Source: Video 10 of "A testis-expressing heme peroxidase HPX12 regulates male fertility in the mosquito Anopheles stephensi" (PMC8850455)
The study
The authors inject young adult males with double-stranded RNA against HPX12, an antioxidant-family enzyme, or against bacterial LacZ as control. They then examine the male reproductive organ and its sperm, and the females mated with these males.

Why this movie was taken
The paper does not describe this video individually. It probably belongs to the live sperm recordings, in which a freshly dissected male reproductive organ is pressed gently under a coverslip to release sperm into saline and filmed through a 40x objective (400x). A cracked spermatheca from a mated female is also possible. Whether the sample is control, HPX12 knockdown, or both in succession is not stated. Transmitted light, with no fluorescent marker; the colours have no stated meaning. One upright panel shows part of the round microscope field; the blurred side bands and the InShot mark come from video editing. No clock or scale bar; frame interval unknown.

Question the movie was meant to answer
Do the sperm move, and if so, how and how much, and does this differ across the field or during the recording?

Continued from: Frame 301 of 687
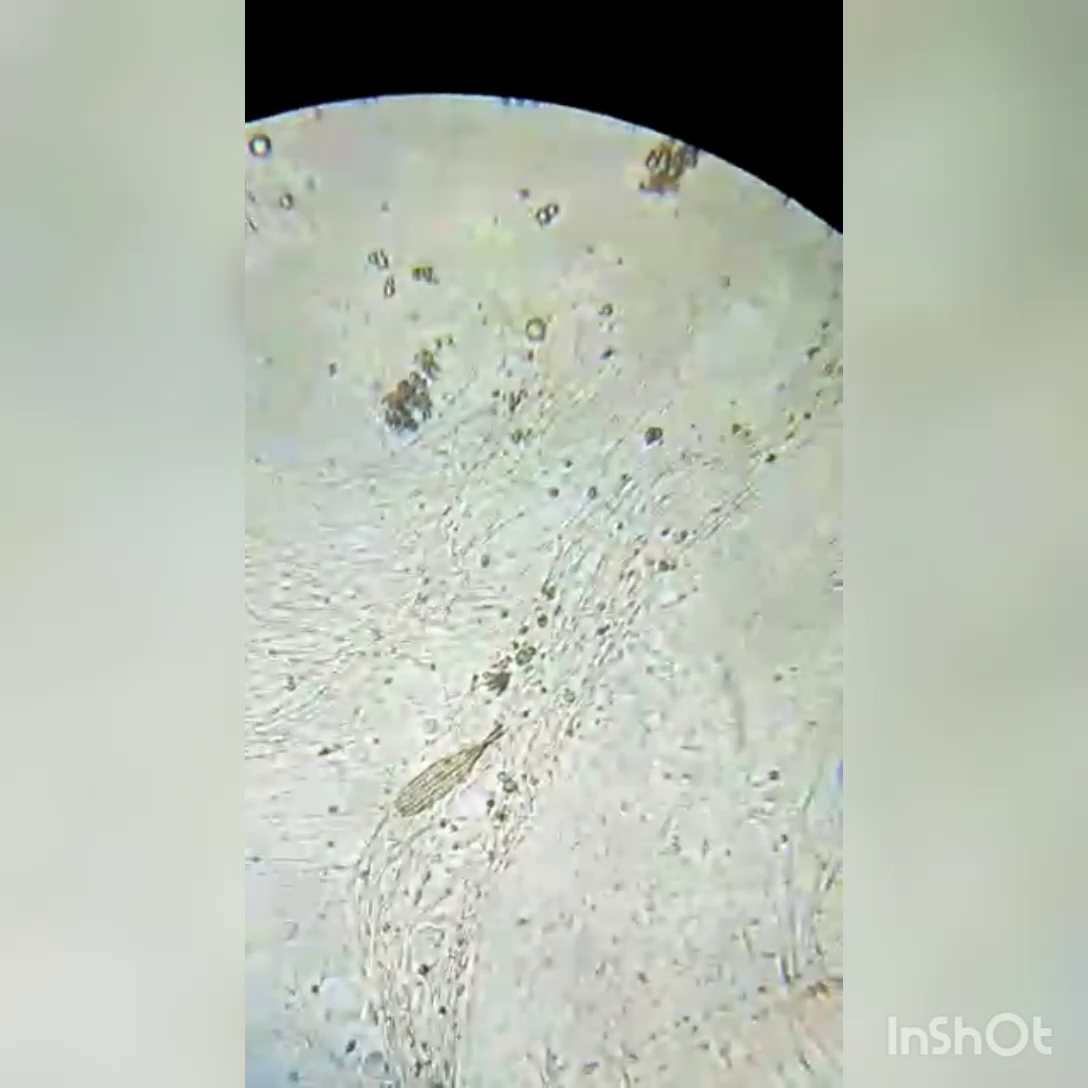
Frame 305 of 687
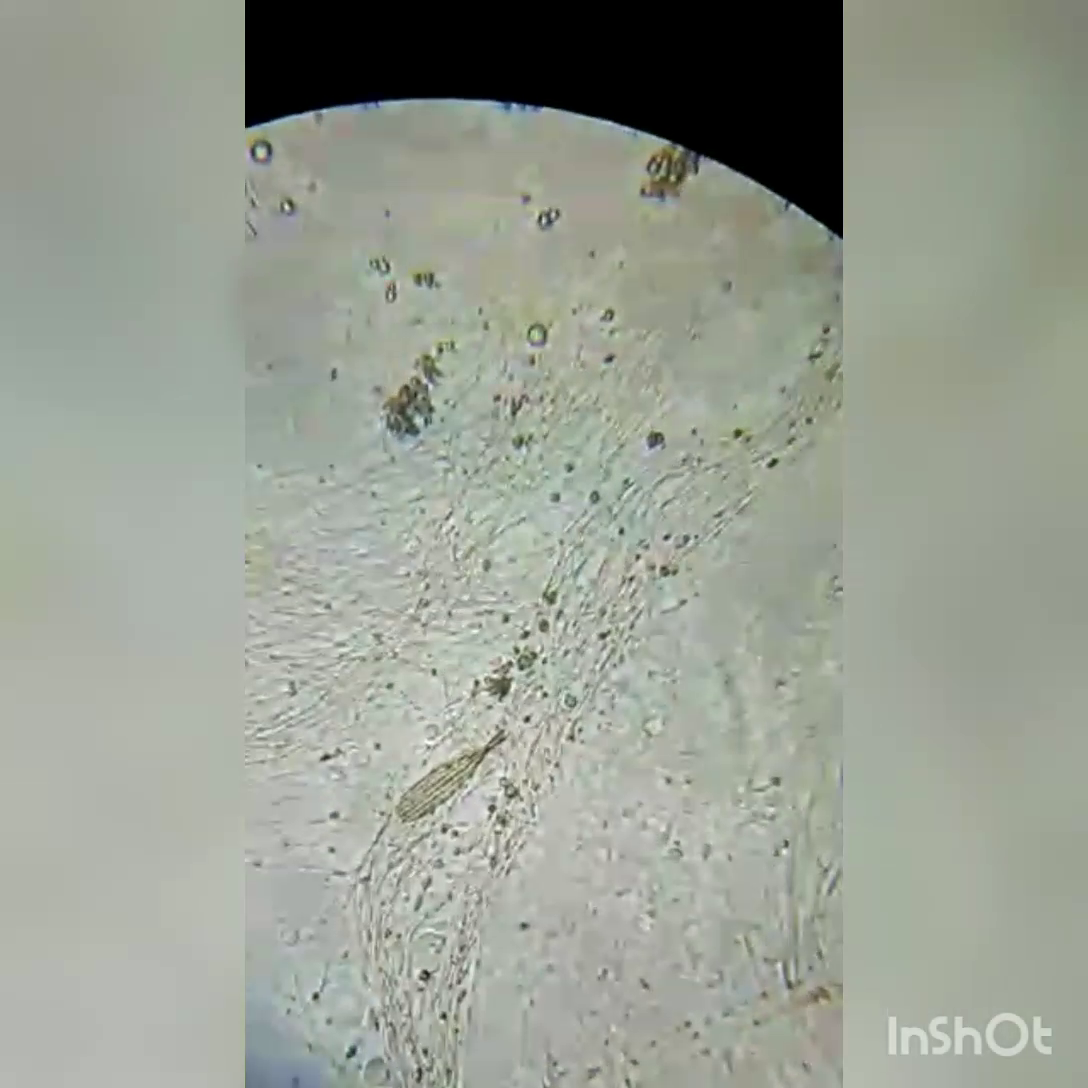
The sperm mass still shows no activity of its own. The scale, the pigmented clumps, the droplets and the granules among the tails all shift by the same small step, and the rim of the microscope field shifts with them. The camera therefore moved against the eyepiece here, rather than the stage carrying the preparation, and the tissue itself stayed essentially still.

As the image darkens, fine tails emerge in place between the nearer pigmented clump and the large sharp-rimmed droplet, fanning into the zone between the two branches of the tract. They appear too broadly and too quickly to be sperm swimming in. This corrects my earlier nearly clear patch: at least part of it holds washed-out sperm, so the bundle looks more like one loosely splayed sheet than two cleanly divided bands, and the spill's edge lies farther out.

No granule is visibly jostled and no tail changes its bend, but four frames add little, so motility remains undecided.

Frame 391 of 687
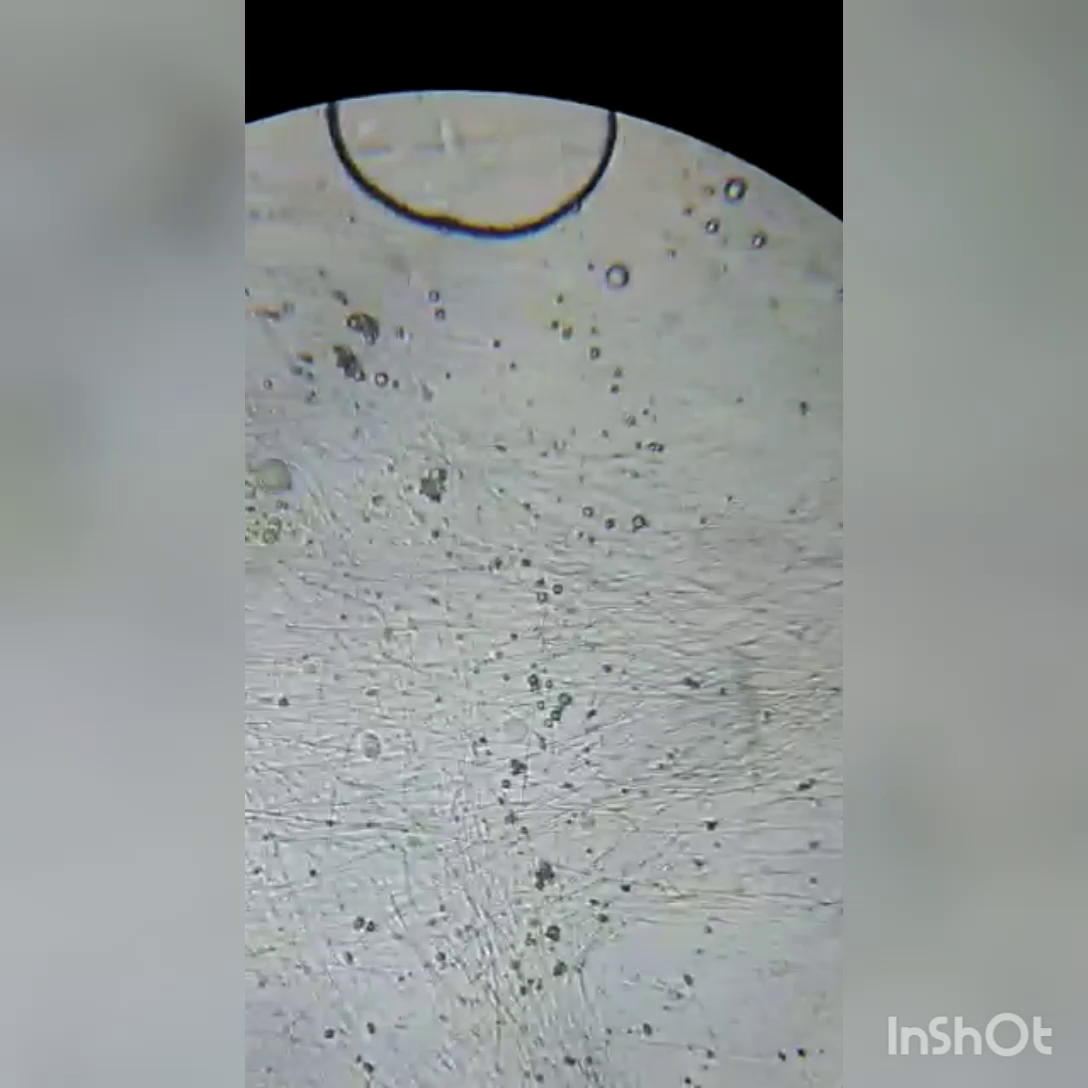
The sperm tails give the best evidence yet of quiescence. Before the stage moves, they hold still while the image sharpens, showing that they also fill much of the zone past the pigmented clump and curve around an oval clear patch. Over this longer pause, those curves and the main tract's bends recur nearly unchanged, and nearly all the granules among them keep their spacing. The exception is one dark granule at the edge of the near tract, which creeps slowly past a large pale round body by about its own width while the tails beside it stay put. That looks like slow passive drift rather than flagellar jostling. Many flagella beating out of step should not look alike at separate moments, so vigorous motility is unlikely here, though feeble or rapid small beats could escape notice.

The stage then carries the tissue sideways in bursts, past the scale. A broad mat of wavy tails runs crosswise and meets a straighter, granule-strewn group at a steep angle. Many tails are loosely spread, so packing alone explains stillness less well here. The mat thins toward a thick-rimmed disc, almost certainly trapped air, and nearby small sharp-rimmed spheres may be microbubbles rather than secretory or lipid droplets. Treatment remains unknown, so none of this can be assigned to HPX12.

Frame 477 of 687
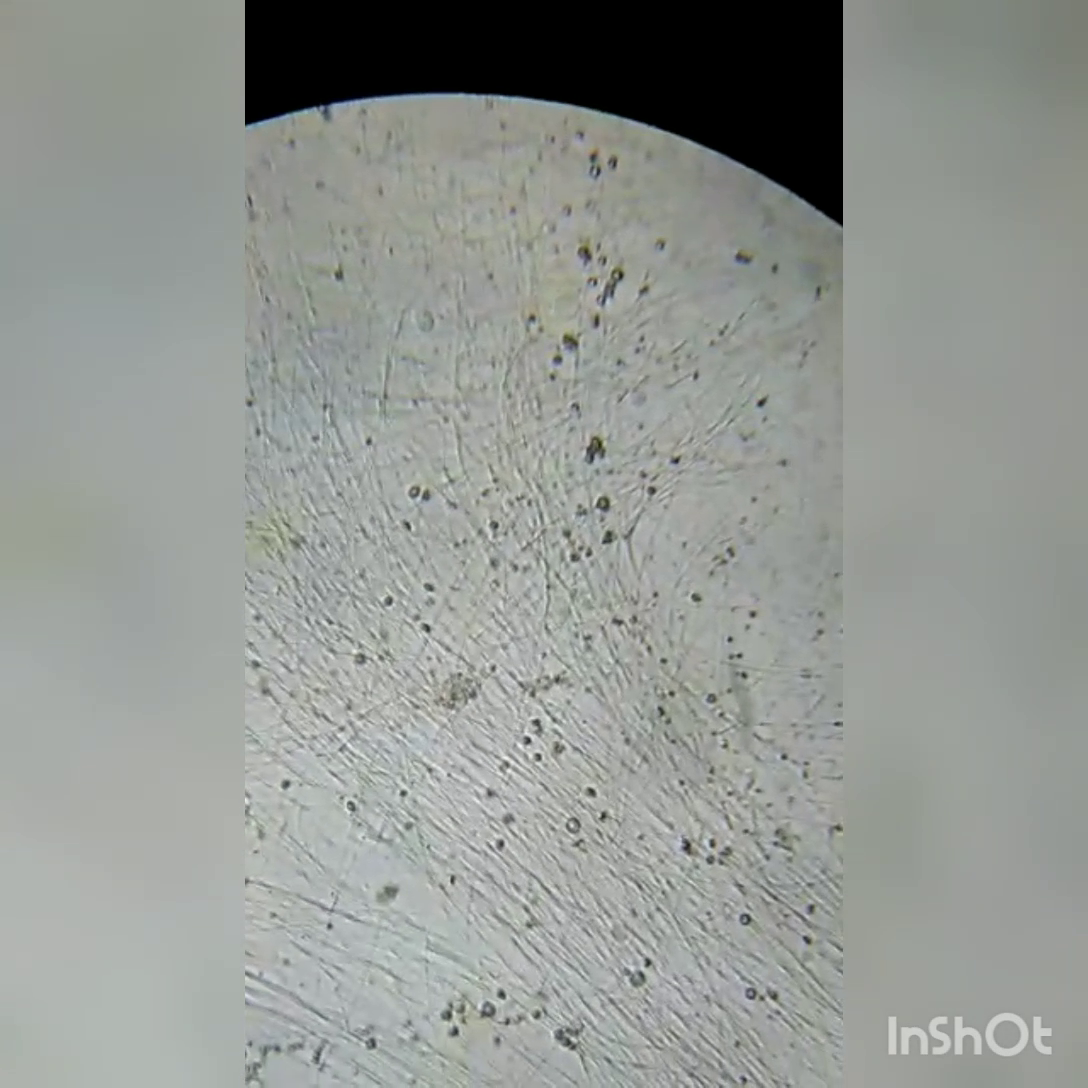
The sperm lie in overlapping layers, and their tails still show no resolvable beating. During the initial pause the tails beside the pigmented clumps change from indistinct to sharply slanted, while those clumps and the air bubble stay put. Among the nearby granules, crosswise and lengthwise tails are visible together in the same place, so the two groups I described as meeting at a steep angle are at least partly laid over one another.

The stage then carries the tissue lengthwise, quickly at first and then slowly. The granules keep their spacing and the lengthwise tails persist on their courses, but the crosswise mat fades. Lengthwise travel blurs crosswise tails most, and a nearby droplet's rim thickens, so motion blur and a change of focus probably hide this layer; the sperm did not turn or leave.

A small crossing of straight strands keeps its form through the slower travel, adding support for quiescence, though weak or fast beats could escape detection.

The newly exposed tails form a broad, nearly parallel sheet, with thicker strands beyond a sparser patch. This order may survive from cyst bundles or come from shear during pressing.

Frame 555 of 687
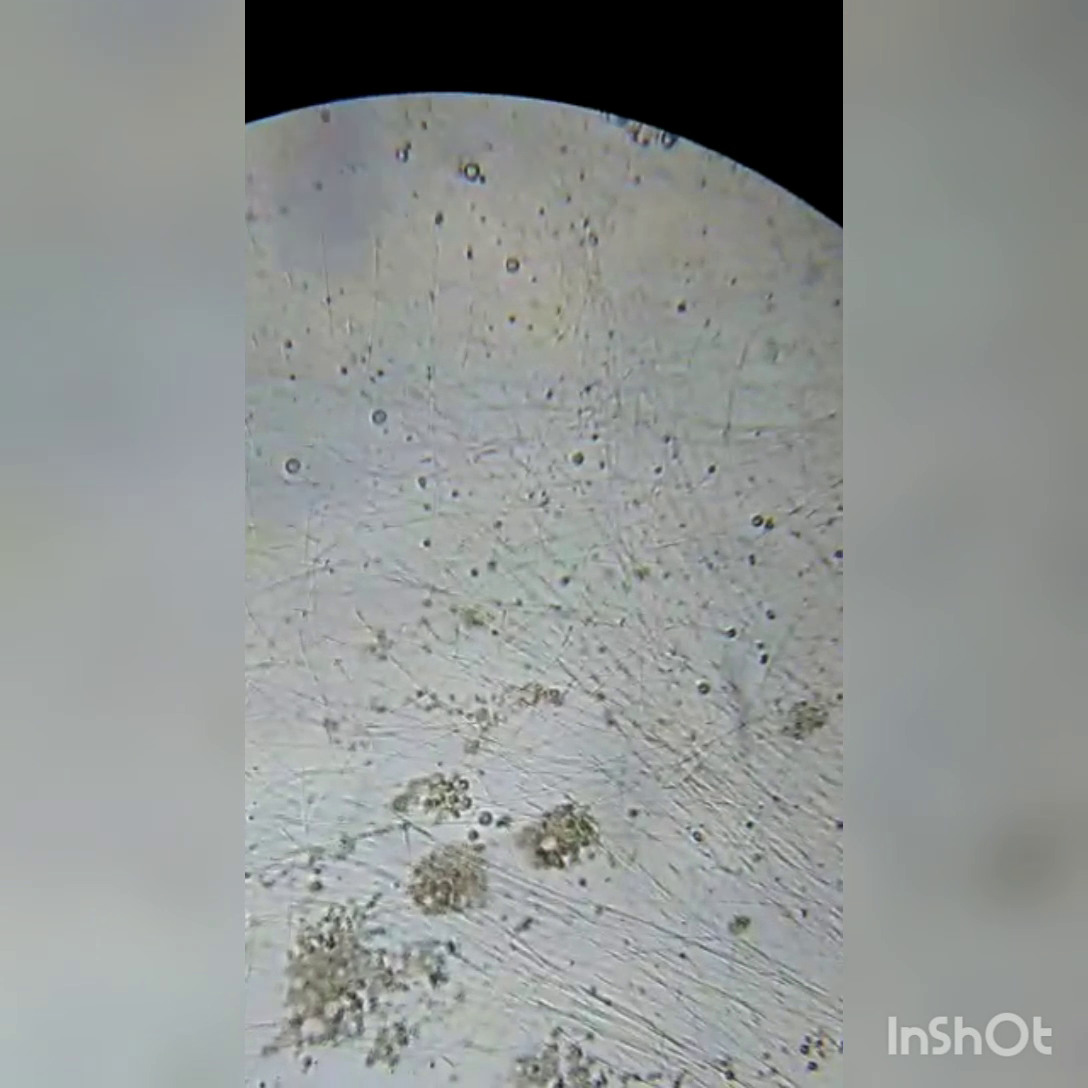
The sperm tails remain quiescent as far as this view can resolve. During the initial pause, crossings, bends and trapped droplets recur almost unchanged. The stage then carries the preparation sideways in three steps with pauses between, and the small granular clump and dark speck within the sheet travel the same distance. The tails blur in each step and return sharp on similar courses, so neither swimming nor dispersal explains the change. Feeble or fast, small beats still cannot be excluded.

The sheet thins into sparser, straighter, crossing tails around several compact clusters newly brought into view. Each is packed with round granules, and one encloses a pale vacuole-like space. They are probably fat-body cells loaded with lipid droplets or accessory-gland cells with secretory granules; germ-cell cysts are possible but would normally look more uniform. Their edges fray into loose spheres resembling those scattered among the tails, so I now favour cell-derived droplets over microbubbles for many of the small ones. The mixture suggests that pressing ruptured neighbouring tissue as well as releasing sperm.

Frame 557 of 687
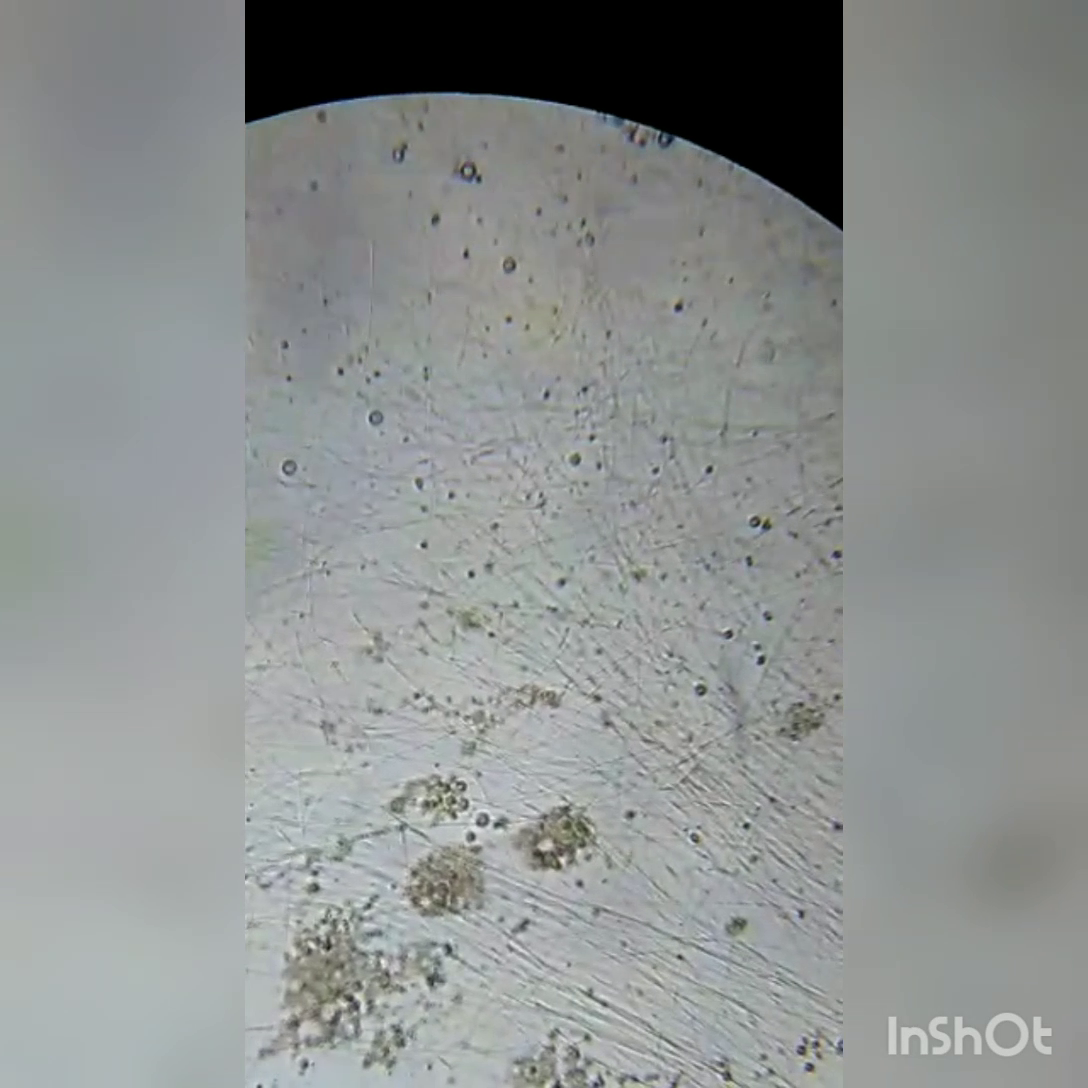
The sperm tails show no activity of their own over these two frames. The granule-filled clusters, the crossing tails around them and the free droplets all shift by nearly the same small step. The rim of the microscope field appears to shift with them, so the camera probably moved slightly against the eyepiece while the tissue stayed still.

The droplets in the sparse zone beyond the tails are useful here. Few tails are resolved around them, so they are probably less trapped than the granules in the dense sheet, yet they keep their spacing. No outflow or flagellar stirring is therefore detectable, though two frames are too brief to add much to the case for quiescence.

One of the faint, straight strands in that zone fades as the background darkens, while the droplets beside it stay sharp. That is lost fine detail, not a sperm swimming away, and these lowest-contrast strands cannot be securely counted as tails.

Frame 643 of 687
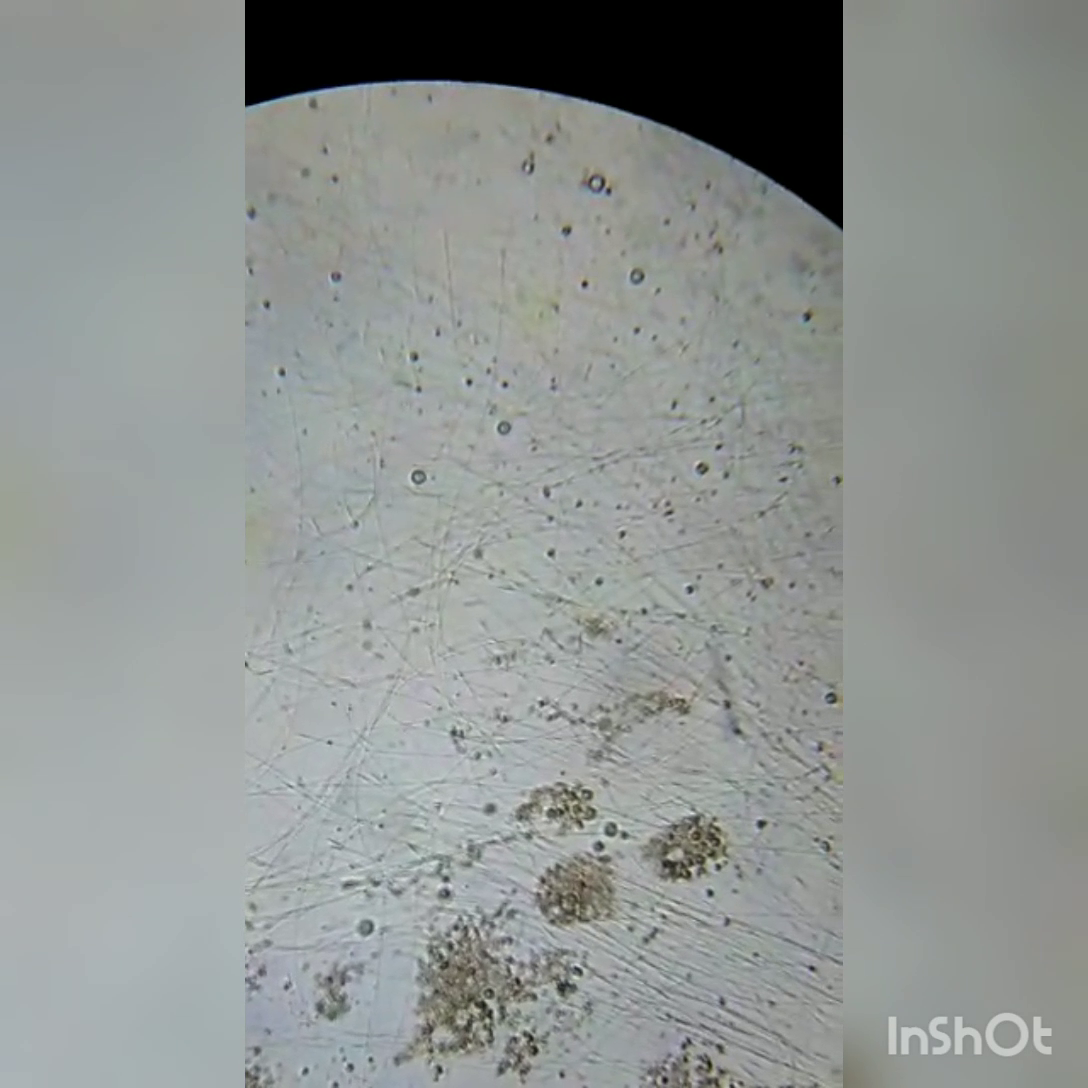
The sperm tails stay quiescent, now in a less confining setting, although the saline around some of them is slowly moving. During the opening pause the tails around the granule-filled clusters keep their courses; the stage then carries everything sideways and stops. The clusters and most droplets keep their spacing, but at least two small droplets in the sparse zone drift toward the clusters by more than the width of a large ringed droplet. One of them holds still until about frame 585 before it starts to move. They glide smoothly and in the same direction, which fits weak flow under the coverslip better than jostling by flagella.

The move exposes long, gently curved tails, many crossing with clear saline between them. Their main crossings and bends recur through the second pause while the free droplets pass nearby. Packing is therefore a poor explanation for stillness here, and tails that stay put in moving fluid are probably anchored, for example stuck to the glass. Feeble or very fast beats could look alike, cold, lack of activation or cell death are equally possible causes, and treatment is unknown.

Longer arcs replace short segments near fixed droplets beyond the clusters, probably a slight focus change rather than straightening tails. Granules lined along a thin strand beside the clusters hold their order, suggesting they adhere to it.

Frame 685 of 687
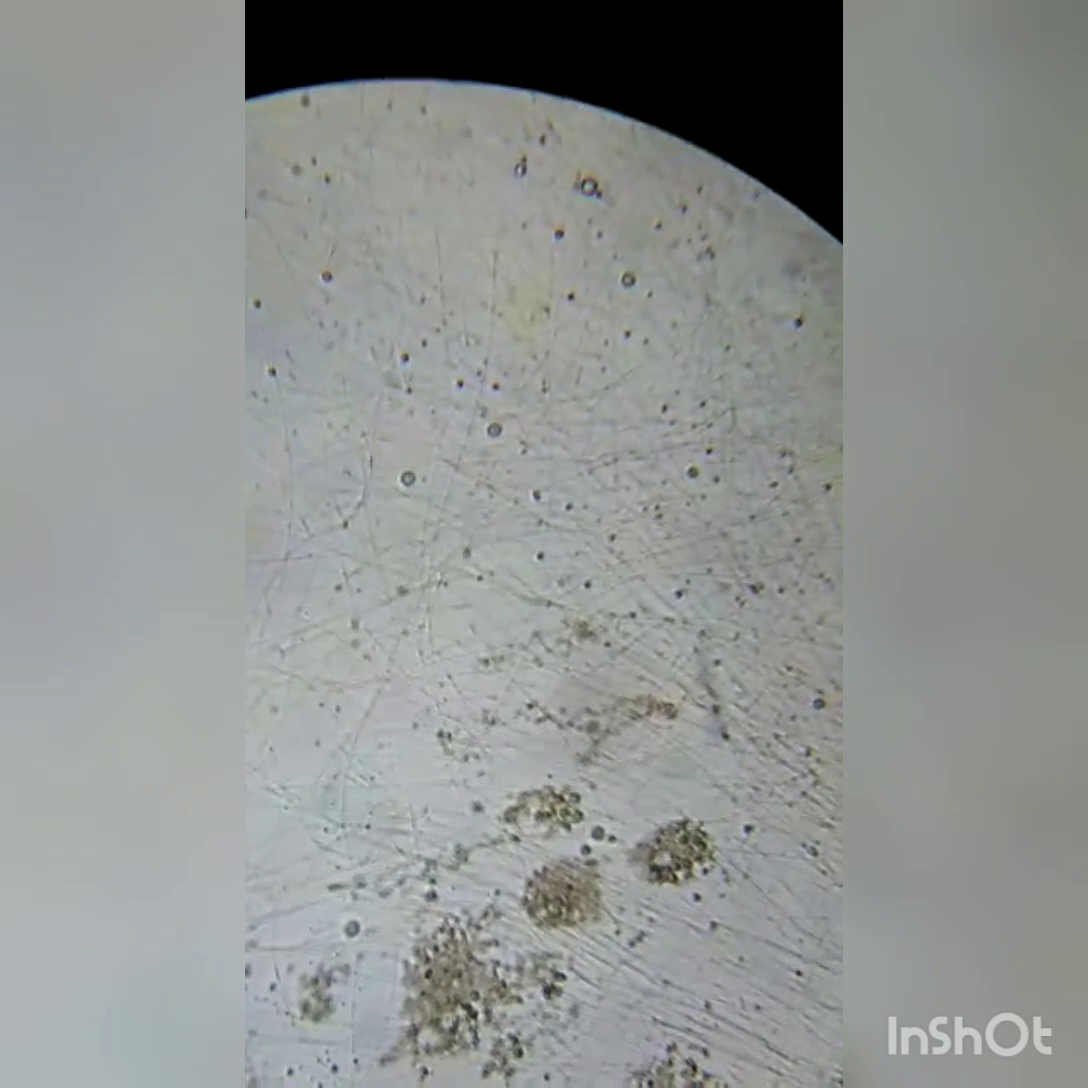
The sperm tails remain quiescent through what is now the longest pause of the recording. The granule-filled clusters, tails and most droplets shift and turn slightly as one, and the microscope rim moves with them, so this is mainly camera movement. The loose crossing beyond the clusters, the pair of straight strands farther out and the bent tail beside the large droplets recur with the same shapes, with no travelling bend or gliding. Vigorous, unsynchronised beating is therefore unlikely here. Beats smaller than about a tail's width remain possible, and some faint tails change visibility with contrast.

The clusters show no further breakup, but the saline is not completely still. At least three small droplets in the sparse zone keep drifting the same way, toward the clusters, by about half the width of a large ringed droplet, while their neighbours and the tails they pass do not move. Slow flow or settling of the fluid probably carries the few free droplets, and most of the others are probably stuck. Tails that this flow does not shift are likely anchored too.

The recording thus shows many released sperm but no resolvable motility in any sharp pause. Adhesion, cold, lack of activation, death or an effect of HPX12 loss could each explain this, and without the treatment or a matched control the movie cannot choose between them.

